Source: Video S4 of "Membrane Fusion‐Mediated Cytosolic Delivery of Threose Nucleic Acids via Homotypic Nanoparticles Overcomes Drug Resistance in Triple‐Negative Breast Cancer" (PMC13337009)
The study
The authors load a synthetic antisense nucleic acid (TNA against AKT2) onto poly-L-lysine cores, coat these with membrane taken from breast cancer cells, and test how such nanoparticles interact with live cultured cells.

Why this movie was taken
It belongs to a FRET-based lipid mixing assay. Live human MDA-MB-468 breast cancer cells were pre-treated with 10 mM methyl-β-cyclodextrin (MβCD, removes membrane cholesterol) for 30 min, then stained with DiI (plasma membrane dye, acceptor; red). Nanoparticles coated with MDA-MB-468 membrane carry DiO in their shell (donor; green). Single panel, merged channels; a separate video shows the FRET channel. Confocal, 63× objective, recorded for about 5 min, from 55 to 60 min after adding nanoparticles; frame interval not given. Scale bar 10 µm. The file was identified from its caption and the merged colours; an untreated-cell merged video (S2) exists, so a mix-up is not fully excluded.

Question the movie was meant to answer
In cholesterol-depleted cells, where are the nanoparticle dye and the cell membrane dye relative to each other, and does this change during the recording?

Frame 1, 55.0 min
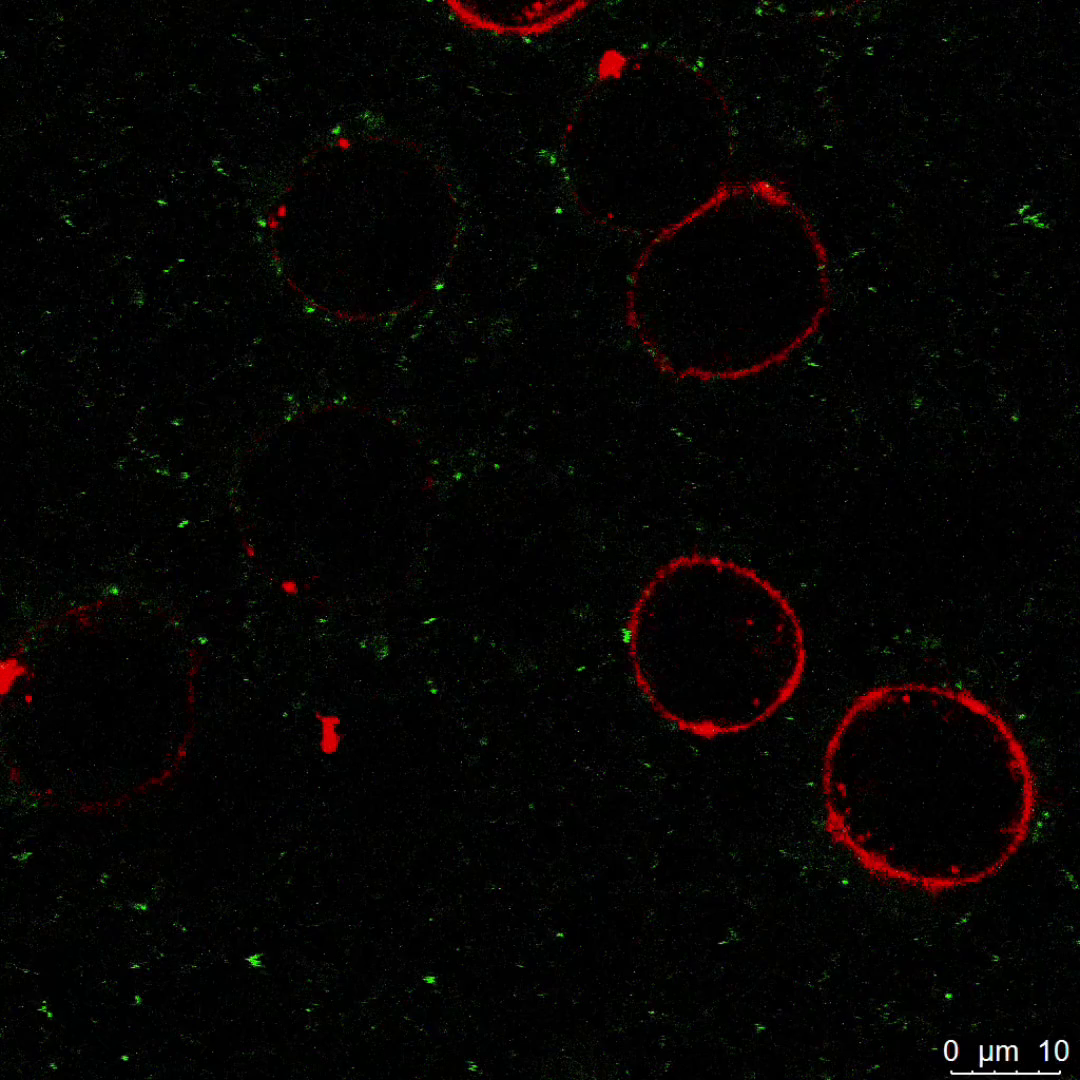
Two membranes are being tested for lipid mixing: the plasma membrane of MDA-MB-468 cells, stained with DiI, and the DiO-labelled shell of nanoparticles coated with membrane from the same cell line. If a shell fused, its DiO should spread sideways into the plasma membrane; if a particle were engulfed whole, DiO should appear as spots inside the cell. Cholesterol influences bilayer order, curvature and fusion, and also supports caveolar and clathrin uptake, so its removal by MβCD could impair either route.

At 55 min after addition, the two dyes remain largely separate. DiI outlines rounded cells, strongly in some and faintly in others, probably reflecting uneven dye loading. DiO stays mostly in discrete particles, many in the medium, where smeared, jagged shapes suggest movement during scanning. About a third lie at or within 2–3 µm outside a cell edge, including one beside a strongly stained cell. A weak DiO haze, two to three times the signal of the medium, also follows the edges of the two uppermost faint cells; it could be particles too dim or crowded to resolve, or some dye already in the membrane. No DiO spots lie inside the cells. The DiI spots beneath some membranes may be internalised membrane or dye aggregates.

So contact occurs without obvious mixing. However, light microscopy cannot distinguish docking from fusion at one spot, and FRET would dim DiO precisely where the dyes mixed, so a small transfer could be missed here.

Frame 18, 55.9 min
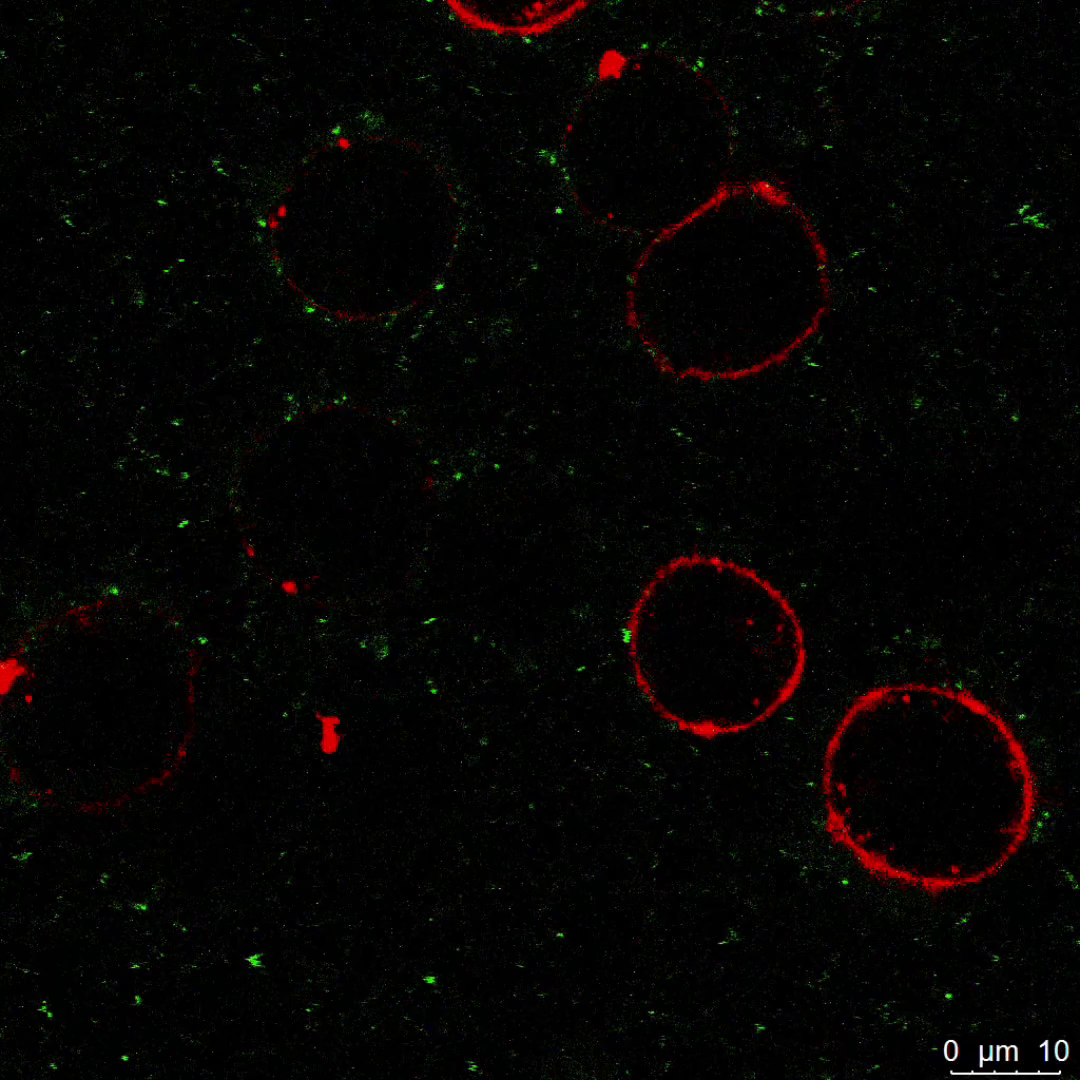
Neither membrane changes detectably over this minute: DiI stays in the plasma membranes and DiO in separate particles. The particle against the strongly stained cell keeps its place and shape without spreading along the rim or moving inward.

That stillness cannot be read as stable docking. A free particle of roughly 100–200 nm in watery medium should diffuse many micrometres in a minute, yet even particles far from any cell keep their positions and jagged outlines, and so do the DiI spots inside cells, which would be expected to move if they are endosomes. Cells and medium standing equally still, down to the background grain, point to one exposure being held on screen rather than to anything the cells or particles are doing. The interval therefore says nothing about whether cholesterol depletion blocks docking, fusion or uptake.

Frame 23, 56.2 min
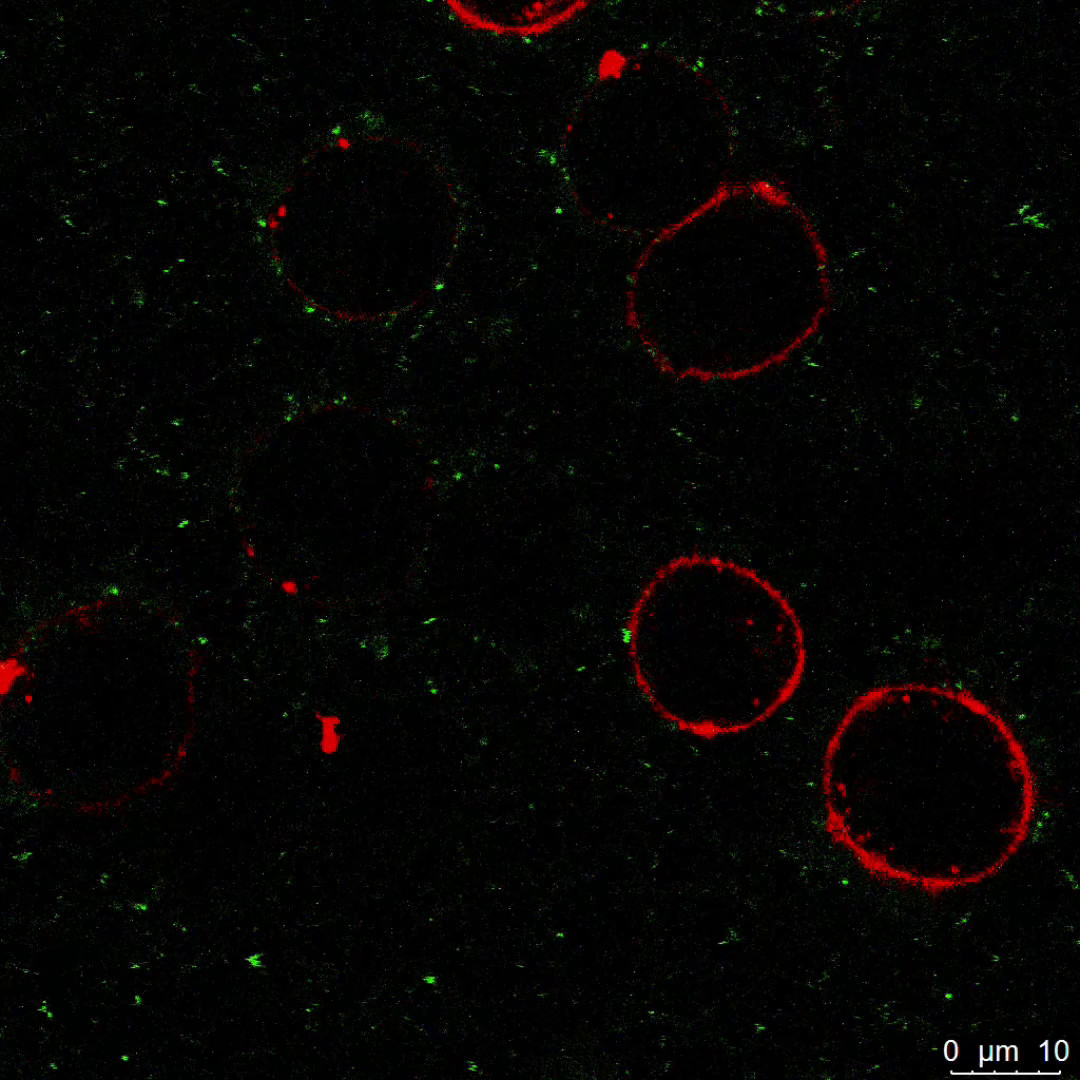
Neither the cells nor the nanoparticles change detectably over these roughly 20 seconds. DiI remains in the plasma membranes and in the spots beneath them, and DiO remains in separate particles, including the one against the strongly stained cell.

This stillness says little about cholesterol. Endosomes in live cells usually jitter or travel within seconds, and freely suspended particles would move, yet the internal DiI spots, the jagged particle outlines and even the fine grain of the background look the same throughout. The same exposure is still being held, so the interval should not count as evidence that fusion or uptake is blocked.

Spatially, the clearest contacts include several DiO dots along the rim of a faintly stained cell, so contact is not confined to well-labelled cells. With so little DiI acceptor there, however, lipid mixing would be hard to detect by FRET.

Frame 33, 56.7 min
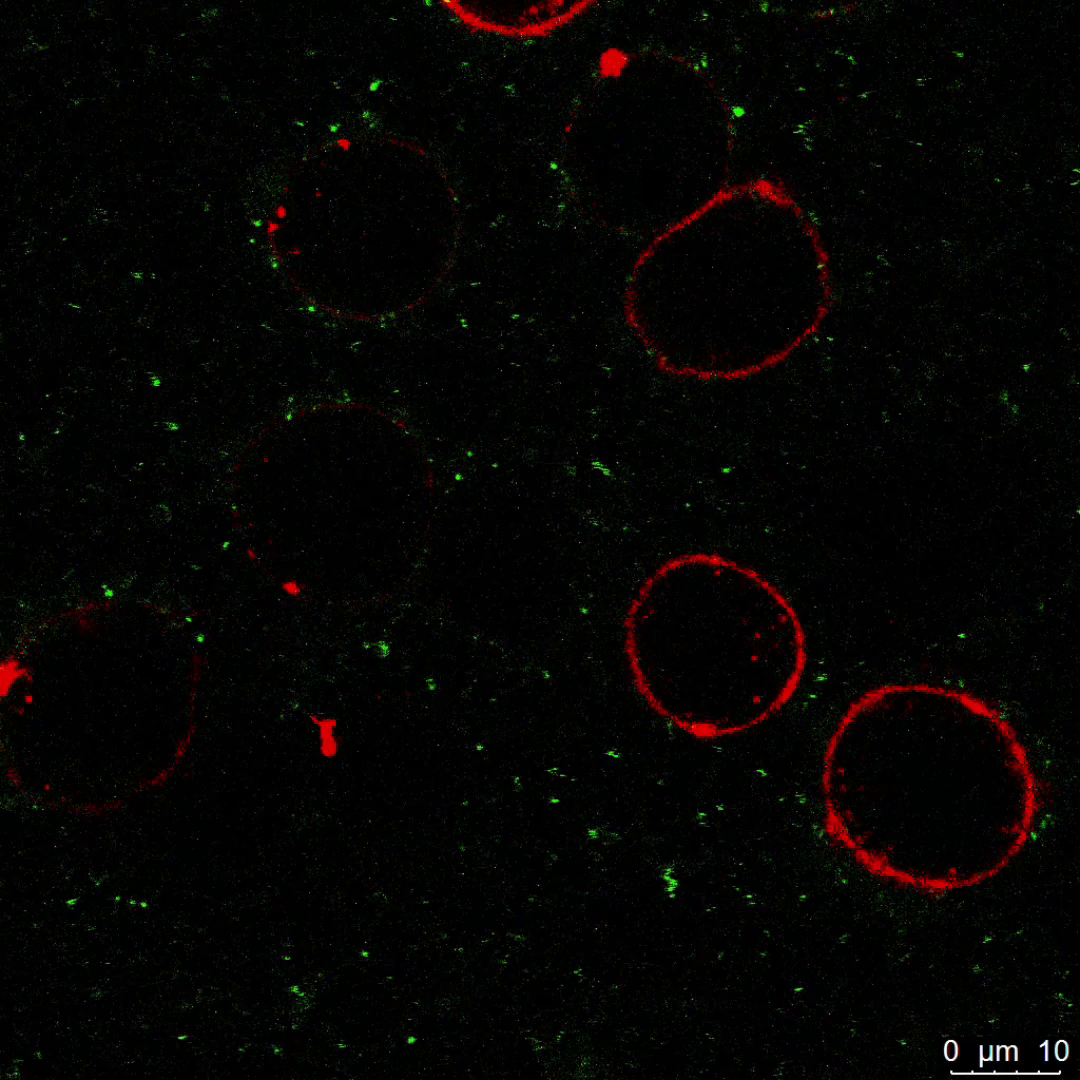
The nanoparticles are mobile in the medium while the cells keep their shape and position: of the DiO particles more than 5 µm from a stained edge, only about one in ten is still in place, against about half of those within 1 µm of an edge. So particles near the cell surface are held far more often than those in the medium.

The particle beside the strongly stained cell is gone from its rim, so that contact was not stably docked in this plane. It probably detached or moved out of focus; fusion with dilution or FRET quenching of DiO is possible, but no DiO rim or internal spot marks it. Conversely, a bright DiO particle now sits about 1 µm outside the rim of the uppermost faint cell, where only a dim dot was visible before; it probably arrived or came into focus. DiO dots also stay near the other faint cells and the lowest strongly stained one.

DiI spots inside the strongly stained cell have also rearranged, consistent with moving endosomes or a slight focus shift. None visibly carries DiO, so there is still no clear mixing or uptake.

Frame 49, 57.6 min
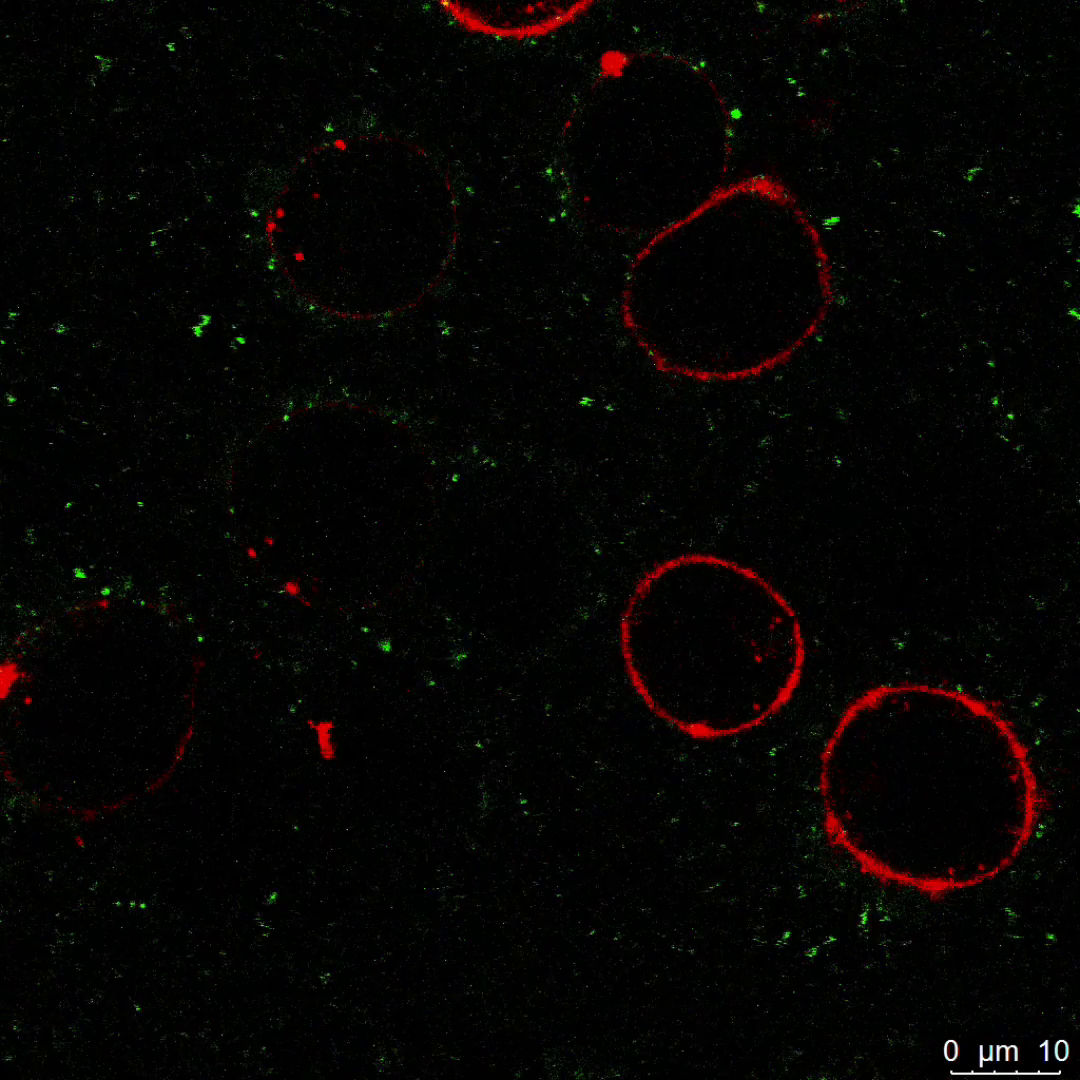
Two nanoparticle populations are now separable, one moving freely in the medium and one held near cells. In this new exposure most DiO particles have rearranged again, but the bright one beside the uppermost faintly stained cell, and dots along other faint cells, stay within about half a micrometre. Free particles would have diffused away, so these are probably held at the surface. They remain compact, and the weak DiO haze along the faint rims is no stronger than at 55 min, so no lipid is visibly spreading from them.

Not all tethering need be to stained membrane, however: a short row and a few single dots away from visible outlines also persist, perhaps on the substrate or on unstained cell material.

Strongly stained cells as a group keep fewer DiO dots, but not uniformly: the lowest one retains several about 1–2 µm outside its rim, whereas the one that lost its particle keeps none. Dense DiI could quench or mask DiO, or these cells may bind fewer particles, and this merged view cannot separate these.

DiI spots inside several cells have moved while the outlines barely shift, which fits endosome traffic continuing after MβCD, though a slight focus change could contribute. None clearly carries DiO.

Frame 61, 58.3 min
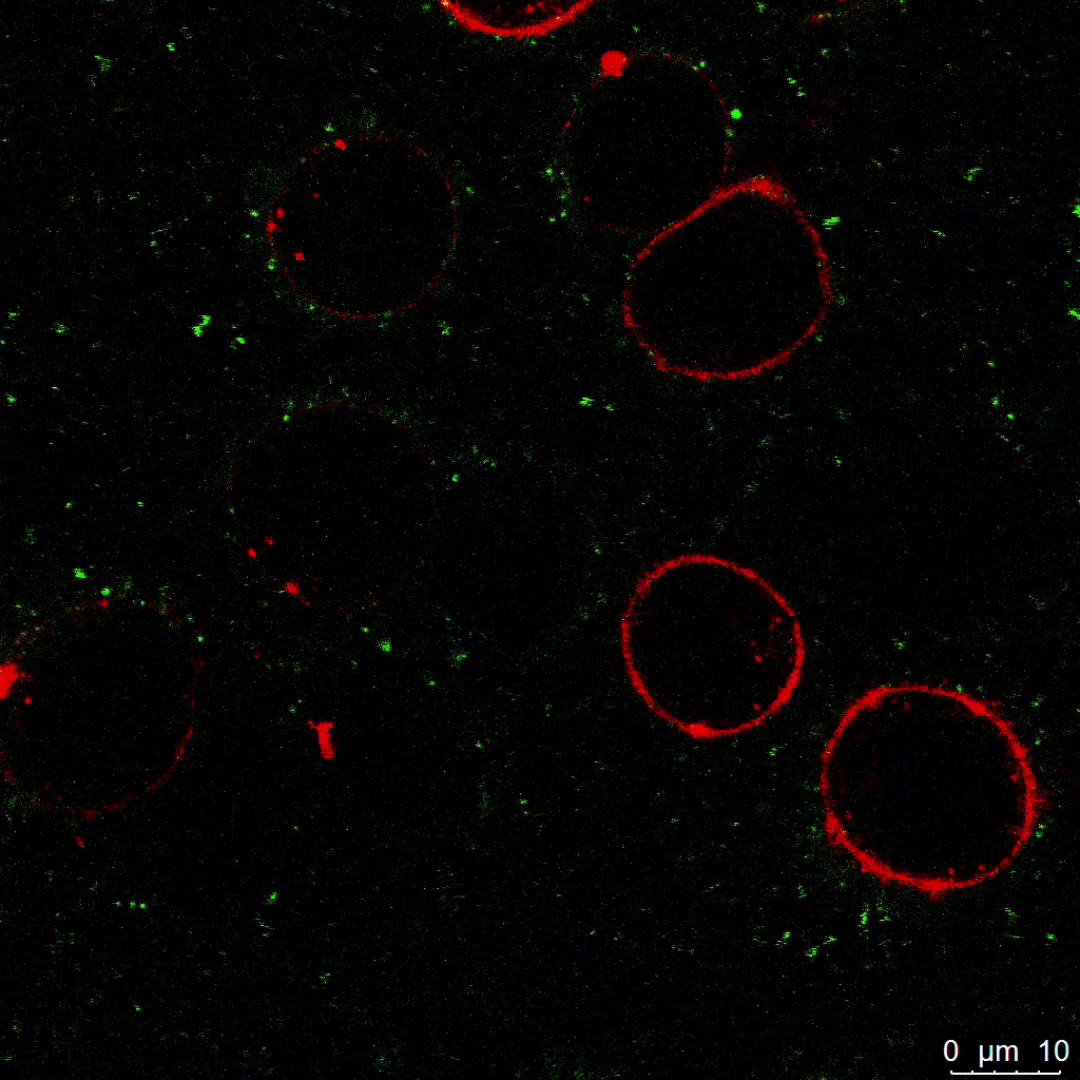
Neither the cells nor the nanoparticles change detectably over these 40 seconds. Even freely moving DiO particles and DiI spots inside cells, which had rearranged between earlier exposures, keep exactly the same pattern, so this is again probably one held exposure. It adds no evidence that the tethered particles stay bound, or that cholesterol loss stops fusion or uptake. The case for tethering still rests on the dots near cell edges, about half of which kept their places each time the free particles rearranged.

The picture itself still shows largely separate membranes. Two small DiO signals overlap DiI on the rim of the cell cut off at the top of the field, but overlap this small fits particles resting on the membrane as well as local lipid mixing. DiI spots just beneath the membrane of the strongly stained cells, possibly endosomes or membrane folds, carry no clear DiO.

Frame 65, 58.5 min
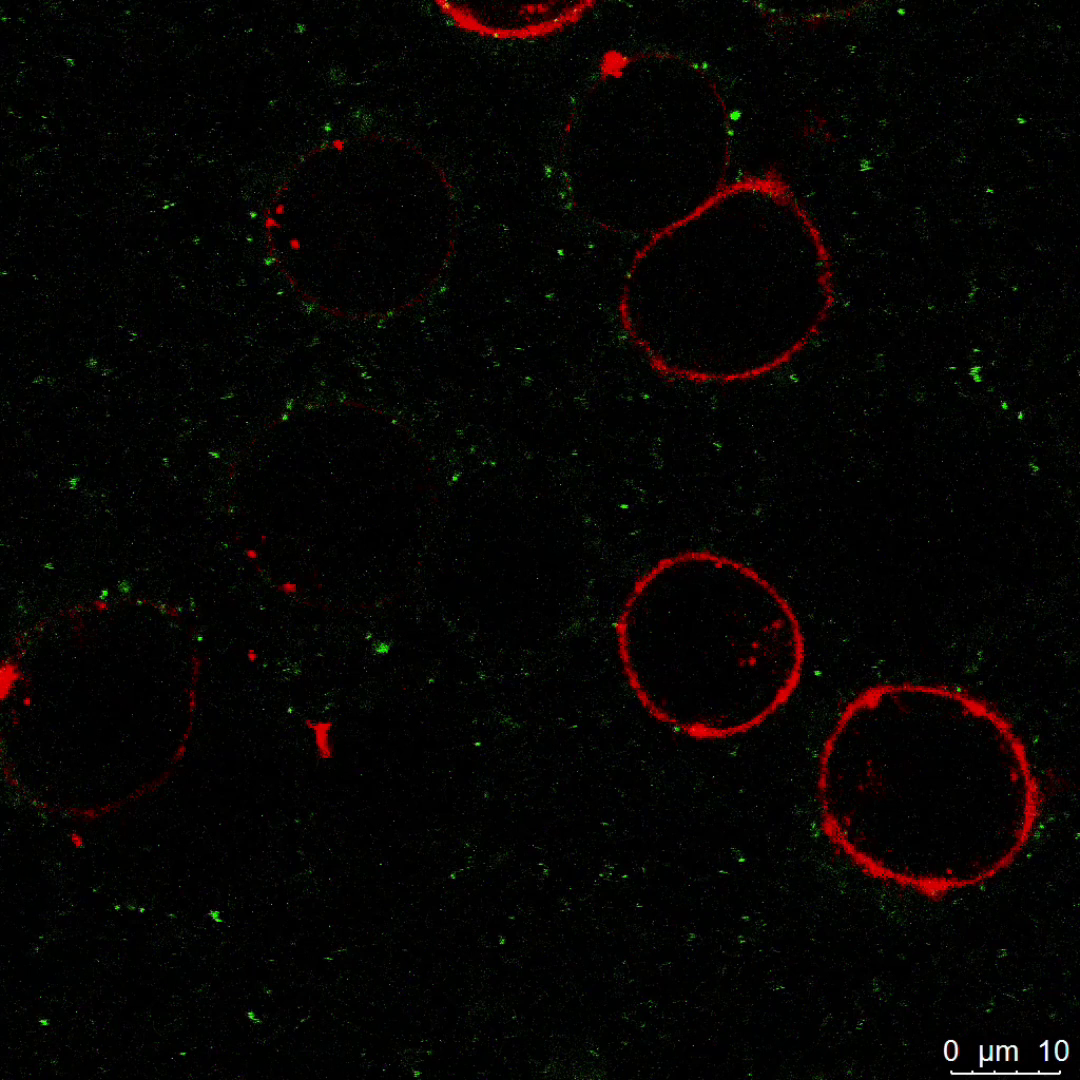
Held nanoparticles stay in place through another independent exposure, which strengthens the case for two populations. The bright DiO particle beside the uppermost faintly stained cell, its neighbours and dots along other faint cells hardly move, and several beside the lowest strongly stained cell stay too, while most free particles rearrange. Staying put is not proof of specific membrane binding, however, because the short row away from any stained outline also persists.

Around the strongly stained cell that adjoins the uppermost faint one, a bright particle has gone and others have appeared below, but all lie about 2–3 µm from its rim, so they are probably passing through the medium and say nothing about docking.

Inside cells, one DiI spot in a faint cell has moved about 1 µm, and more spots are visible in two strongly stained cells, consistent with endosome traffic. The strong DiI rims have brightened slightly, so a small focus shift may contribute too. These spots carry no clear DiO, the tethered dots stay compact and the weak haze on the faint rims has not grown, so neither uptake nor lipid spreading is evident here; FRET-dimmed DiO could still hide limited mixing.

